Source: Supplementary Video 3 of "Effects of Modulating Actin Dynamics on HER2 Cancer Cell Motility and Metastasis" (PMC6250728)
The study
The authors treat HER2-positive human cancer cell lines with mycalolide B (Myc B), a marine macrolide toxin known to sever and cap actin filaments, and test what it does to the cells' actin, growth, movement and spread.

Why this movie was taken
It is the vehicle control for the live imaging of Myc B-treated cells. Human SKOV3 ovarian cancer cells stably expressing LifeAct-GFP (green, reports filamentous actin) are in medium with 1% DMSO only, no toxin. Single green channel, one panel, spinning disk confocal microscope, 60X objective, climate-controlled chamber. The file has 10 frames of 512 by 512 pixels. The clock printed at top left runs from 47 to 137 min, so about 10 min per frame if evenly spaced; the legend says treatment lasted up to 137 min, so the clock probably counts from DMSO addition, but this is not stated outright. No scale bar is visible in the frames supplied.

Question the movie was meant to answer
How does filamentous actin, at the cell edge and inside the cell, behave over time in cells given only the vehicle?

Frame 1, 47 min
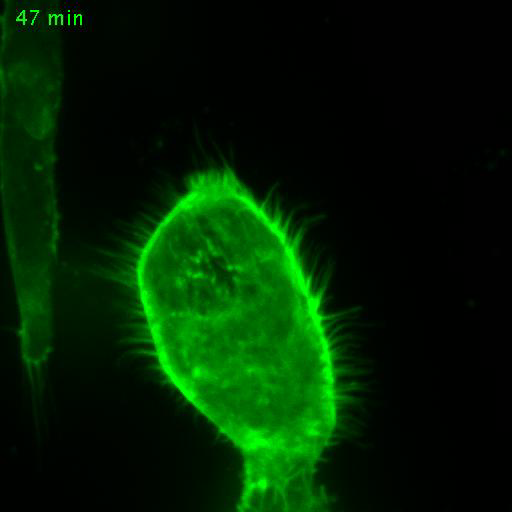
These SKOV3 ovarian cancer cells keep their shape and move by continually building and dismantling actin filaments: monomers add mainly at barbed ends, while cofilin-type severing and depolymerisation return subunits to the pool. Myc B would sever filaments and cap those ends, so this DMSO-only movie asks what the turnover looks like when it is left alone. LifeAct-GFP reports filaments, but the probe also binds monomers and diffuses freely, so the even cytoplasmic haze is not all filamentous actin.

At 47 min the central cell has an intact actin system. A dense, continuous cortex, presumably tensioned by myosin II, underlies its smooth, rounded flanks, and dozens of slender actin-filled projections radiate from it. These could be filopodia, microvilli or retraction fibres left as the edge drew in; only their later behaviour can separate these. A tuft at one end and a narrower, filament-laced extension at the other suggest an elongated cell, though no leading edge is obvious. Inside, short actin rods and patches cluster in one half, perhaps dorsal folds or actin on membranes. The slender neighbour is dimmer, probably from lower probe expression or a different focal height, and trails fine threads from its tip, resembling retraction fibres.

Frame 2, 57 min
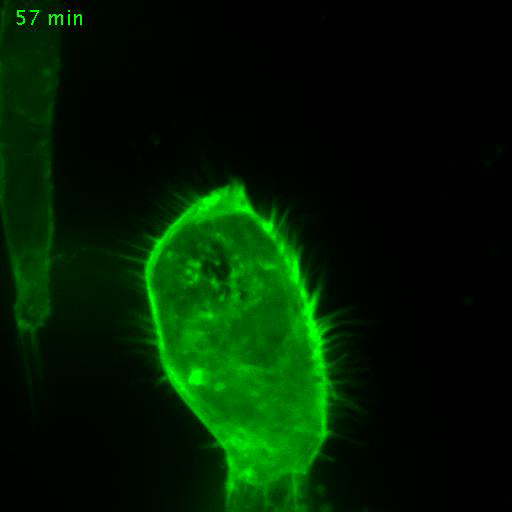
The vehicle-treated cell keeps remodelling its actin without losing it. The broad tuft at the upper end has gathered into a pointed peak over a dense actin band, and that end has drawn in. The lower extension has widened, and its edge now forms arches between actin-filled strands that run on beyond it, as if the sheet between the strands were beginning to withdraw. Myosin II contraction with local filament assembly could produce this, but one step cannot separate shortening from migration. The body is also about 10% smaller in area, and many flank projections are shorter or gone, including a long curved one. Filopodial turnover would fit, though a small focal change could contribute to both.

Inside, the short rods have given way to dots and small ring-like clusters, and a patch near one flank has become larger and brighter. Filament reassembly is likely; actin around vesicles or macropinosomes is a guess.

The neighbour's tip has retracted clearly, leaving its threads stretched behind it, which strengthens the reading of retraction fibres still anchored to the substrate.

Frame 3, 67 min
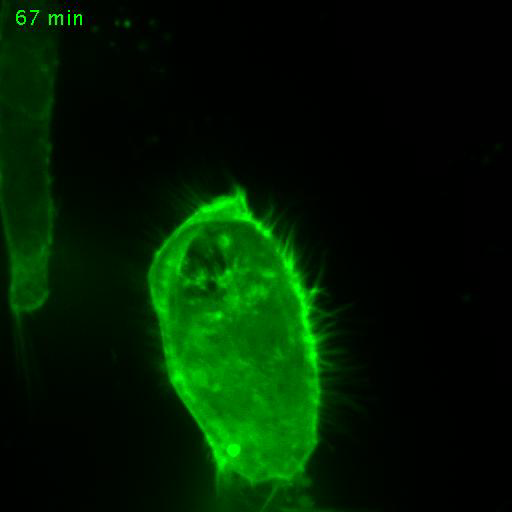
The cell is pulling in its lower extension and closing that end with cortical actin. The filament-laced strands seen at 57 min have given way to a blunt rim with a few fibres and small remnants beyond it, as if the cytoplasm withdrew and left adherent threads behind. The upper end has also drawn in slightly, so both ends are shortening, which fits myosin II contraction better than directed migration.

The left cortex has broadened from one line into a band with an inner edge continuous with the upper actin band, probably a fold or thin flap. Its projections have faded while those on the opposite flank persist; local disassembly or a focal change could explain this. Inside, a probe-poor area has enlarged with actin patches clustering along its margin, perhaps membrane compartments. The patch that brightened near the flank at 57 min has faded in place. A round bright body near the lower end is therefore not that patch; it is probably the bright spot that lay in the extension at 47 and 57 min, carried inward as the extension withdrew.

The neighbour's tip has retracted further and rounded, its threads still trailing.

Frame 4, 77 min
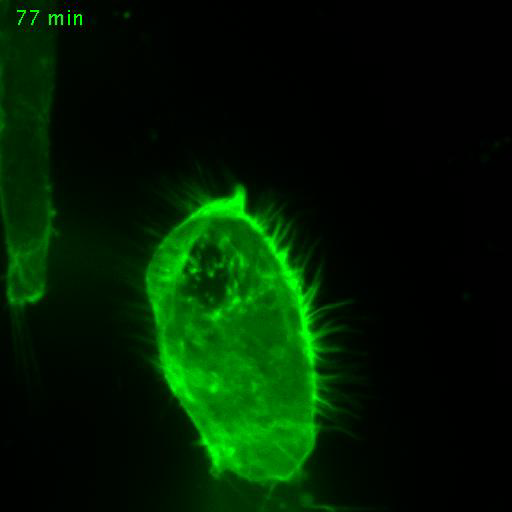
The cell has largely stopped shortening, and its cortex is again covered with actin projections. Both ends hold almost the same position as at 67 min. Fine projections have returned along the upper and left flanks and are longer and more numerous on the right. The left edge has not drawn in, so retraction fibres are a poor explanation there; filopodia or microvilli growing by barbed-end assembly fit better. A small focal change could also have restored them, so the fading at 67 min need not have been disassembly.

At the lower end, the angular rim has smoothed into a curve, with a faint transverse actin band and thin cables behind it, probably contractile bundles reinforcing the retracted end. The round bright body there has blurred into an irregular patch at the same place, either loosening or moving out of plane, while a small spot further up the same flank has brightened.

The probe-poor area has enlarged, and its actin is now discrete dots and short rods within and around it. This would fit actin on clustered vesicles, but that is unproven.

The neighbour's tip has retracted slightly more and shows crossing filaments.

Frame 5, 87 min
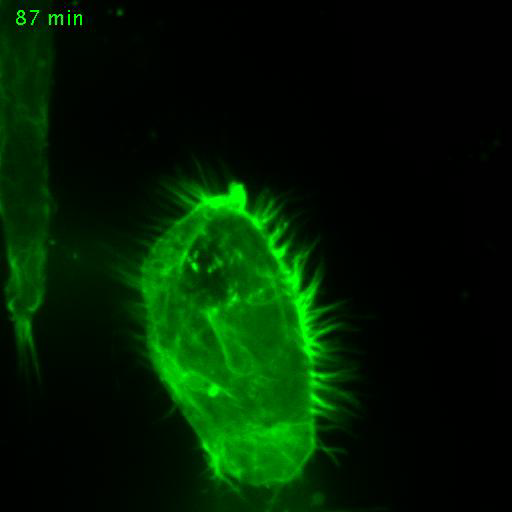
The vehicle-treated cell is still assembling actin, now mainly in projections and internal structures, while its body widens slightly. Projections along the upper and right flanks are denser and brighter, some sharing thick bases as if neighbouring bundles had merged, and new ones splay from the lower corners. The left edge has moved outward and the body covers about 6% more area, further evidence against retraction fibres there. Sharper filaments in both cells suggest a small focal shift that could exaggerate these gains.

A hairpin-shaped actin line now crosses mid-cell from the edge of the probe-poor area, probably a dorsal ruffle or membrane fold. Fewer dots remain in that area. The small spot that brightened on the lower left flank at 77 min is now a compact body with a short filament attached, probably through further actin accumulation. It lies well above the earlier round body at the lower end, whose patch has now gone. The upper peak has become a blunt knob, perhaps by local actin accumulation.

The neighbour has stopped retracting: its tip sits slightly further out, and its threads are brighter, from refilling with actin or better focus.

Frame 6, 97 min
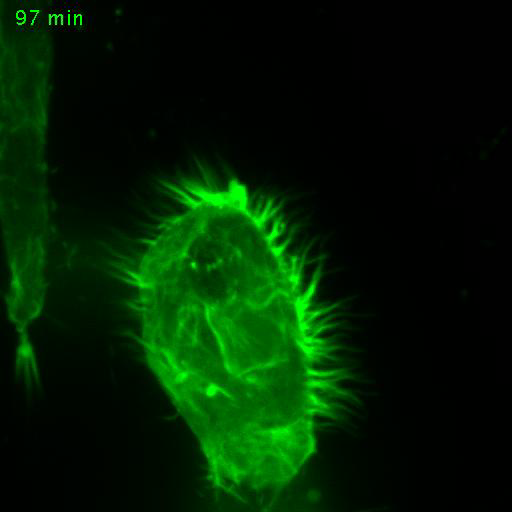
The vehicle-treated cell is reorganising its internal actin while holding its overall outline. The hairpin has opened: its long arm is brighter and more continuous, and its lower end now turns toward the right flank. A new wavy line runs from that flank toward the probe-poor area, so together they partly frame a panel of fine filaments. An expanding dorsal ruffle or the edges of membrane folds would fit, but at 10-minute spacing the lines could have reassembled rather than moved.

The probe-poor area keeps only a short row of dots between two rounded dark zones, consistent with actin at the boundary of membrane compartments, though still unproven. Projections on the left flank are longer and brighter, probably from barbed-end assembly, while the lower right edge has straightened into an angular corner.

The neighbour's tip has narrowed to a thin neck, with an actin-rich node beyond it from which the threads splay. Actin has probably gathered where the threads meet, perhaps at a persisting adhesion.

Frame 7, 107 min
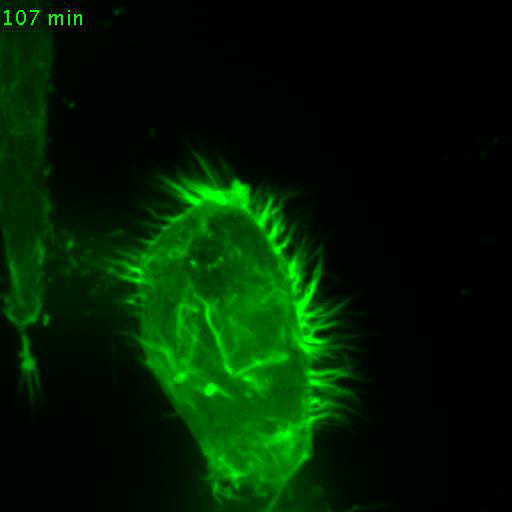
The vehicle-treated cell is consolidating some internal actin structures while dismantling others, with its outline nearly unchanged. The two arms of the angular mid-cell line are brighter and sharper, especially the arm toward the right flank, yet their corner has stayed put. An expanding dorsal ruffle should have travelled, so I now favour a stable membrane fold or actin bundle being reinforced by filament assembly or bundling. A narrow loop beside it has also sharpened. Meanwhile the wavy line from the right flank has broken into faint strands, so this is selective turnover rather than a uniform focal change.

The dots in the probe-poor area and the bright body below have held position, suggesting they are anchored or confined. At the lower end, the smooth rim has become ragged, and short curled filaments now lie at and beyond it. Actin signal has spread outward past the old edge, so the end is probably beginning to extend again, or its adherent lower surface is coming into focus.

The neighbour's node is rounder and further from its tip, so the neck has lengthened without the tip retracting. This weakens the idea of a fixed adhesion at the node. New specks between the cells are of uncertain origin.

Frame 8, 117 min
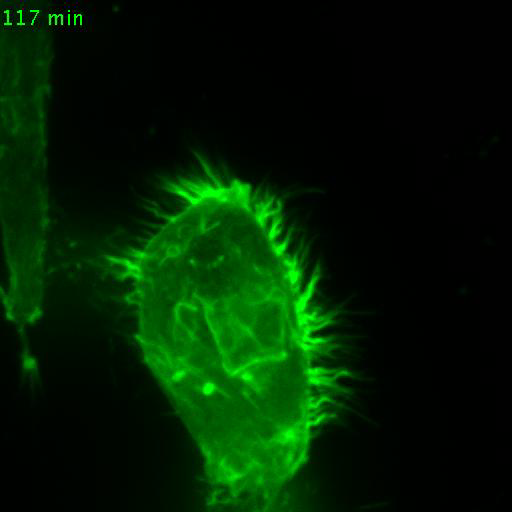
The vehicle-treated cell is extending its internal actin framework while its flanks stay almost still. The angular mid-cell line keeps its corner, and a straight strand now runs alongside the right flank to meet the end of its lower arm. With a faint upper edge, these strands nearly enclose a panel crossed by a sharper diagonal filament. New assembly or bundling onto a stable fold or bundle fits, and the persistent corner again argues against a travelling ruffle. Because the upper edge has partly returned, some of the wavy line's break-up at 107 min may have been a focal effect.

Near the upper left cortex, a small ring with a tail and a pair of short rods have sharpened, perhaps actin on vesicles or small folds. The dots and bright bodies hold position, so anchored structures coexist with ones that turn over within 10 minutes. At the lower end, the curled filaments reach a little further out and more actin lies beyond the old rim, so renewed extension there remains the likelier reading.

The neighbour's tip and node have not moved, but actin now concentrates at the tip's two corners and the threads are fainter.

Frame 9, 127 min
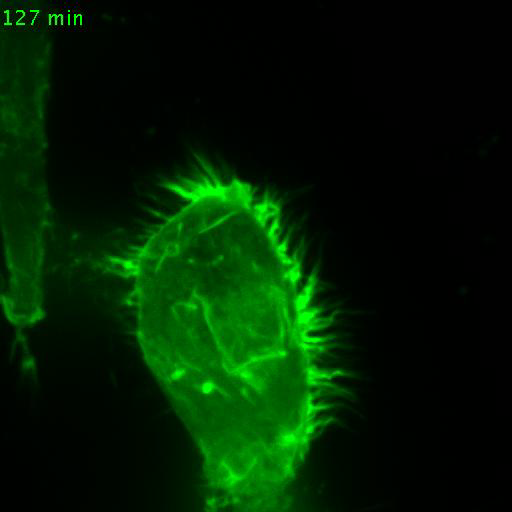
The vehicle-treated cell is building new straight actin bundles near its upper cortex while trimming its mid-cell framework. One of the short rods noted at 117 min has been replaced by a straight bundle about twice as long that reaches toward the upper cortex, and the ring's tail has lengthened too. Filament elongation or end-to-end bundling would explain this, though a tilted bundle coming into focus could look the same.

The panel has lost its diagonal filament and upper edge, and the narrow loop is reduced to a hook, whereas the angular line keeps its corner and the flank strand persists. The upper edge has now come and gone repeatedly, so it is either short-lived or near the focal limit. The bright bodies have not moved. The lower end is narrowing and lengthening: its right corner has drawn in, while filament-laced actin fills the region beyond the old rim and a V-shaped filament stands out behind it.

Actin at the neighbour's two tip corners now joins into a continuous cup, probably a cortical band, and its thread forks above a dimmer node.

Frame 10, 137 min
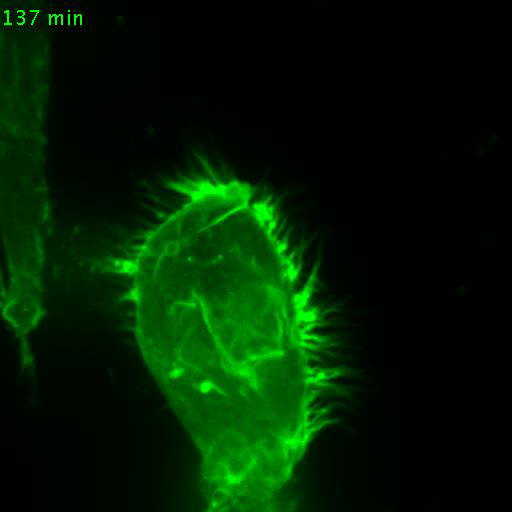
The vehicle-treated cell has joined its new internal bundle to the cortex. The straight bundle has lengthened mainly at its upper end, which now meets the edge beside the knob, while its inner end has barely moved. Filament assembly or bundling at the cortical end would explain this, although a tilted bundle coming into focus still could. The ring is rounder and its tail longer, while the thin rod beside it has faded.

The angular mid-cell line keeps its outer ends, but its corner has broadened and merged with the patch below, so even this stable structure is being remodelled. A fine bent filament has appeared near the bright bodies, which hold position. The lower end is again a tapered, filament-laced extension running out of view, broader than the one at 47 min.

The neighbour's cup has closed into an angular actin ring, and its tip tapers into a single thread, the fork gone.

Throughout, this cell retains a continuous, though thinner, cortex and its projections while internal actin turns over selectively. The DMSO control therefore shows no progressive actin loss, although it retracted early on and later regained some area and its lower extension.

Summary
This SKOV3 cell maintains its actin by turnover: barbed-end assembly presumably balances severing and depolymerisation, while myosin II probably tensions the cortex. From 47 to 67 min it drew in its lower extension, left remnants beyond the new rim and shortened at its upper end, losing nearly a fifth of its visible area. By 77 min shortening had largely stopped and projections had returned on the left flank. From 87 min they became denser on the upper and right flanks, while the body slowly widened on its left side and the smooth cortical band grew thinner, especially there. Inside, rods and dots gave way to linear structures. An angular line kept its corner from 97 to 127 min, then broadened at 137 min, as a straight bundle first seen near the upper cortex reached the edge. A compact actin body near the lower left flank, traceable as a small spot from 57 min, brightened almost in place. The lower end did not stay retracted: from 107 min curled filaments lay beyond its rim, and by 137 min it was again a tapered extension. The neighbour retracted until 77 min, then re-advanced slightly and reorganised its tip.

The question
The movie answers this partly. With vehicle alone, peripheral actin persists for 90 min: projections are present at 47 min, weaker at 67 min, most clearly on the left, and prominent from 97 to 137 min. Internal actin turns over selectively, as the angular line and new bundle show between 97 and 137 min. No progressive actin loss or collapse is visible, whereas in the companion movie of cells in 50 nM Myc B the margin breaks into bright clumps by 32 to 42 min on its clock. However, the cortex thins and the body widens as internal filaments sharpen, so real redistribution and spreading cannot be separated from a focal change. Ten-minute sampling misses filament kinetics, only one cell is seen well, and recording starts at 47 min. Without untreated cells, the movie cannot exclude a DMSO effect.

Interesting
The angular line outlasts neighbouring filaments. It could be a membrane fold or a crosslinked bundle. Its persistence is fairly certain, its identity uncertain. Z-stacks with a membrane dye would separate these, and photobleaching LifeAct would not suffice, since the probe itself exchanges quickly; bleaching labelled actin would measure subunit turnover.

Late projections cluster on the upper and right flanks, leaving the lower left flank nearly bare at 137 min. This could reflect polarised formin or Ena/VASP activity, or differences in height along the cell edge. I am moderately sure of the asymmetry, not of its cause. Fast volumetric imaging with labelled formins or VASP, plus formin inhibition, would test it.

The neighbour's threads gather at an actin-rich node from 97 min that dims from 127 min. It could be a detaching adhesion, or actin and membrane collecting on retraction fibres; in other cells, vesicular migrasomes form at the ends or branch points of such fibres (PMC10397319). Confidence is low; imaging paxillin and integrin, with a membrane marker, would distinguish them.

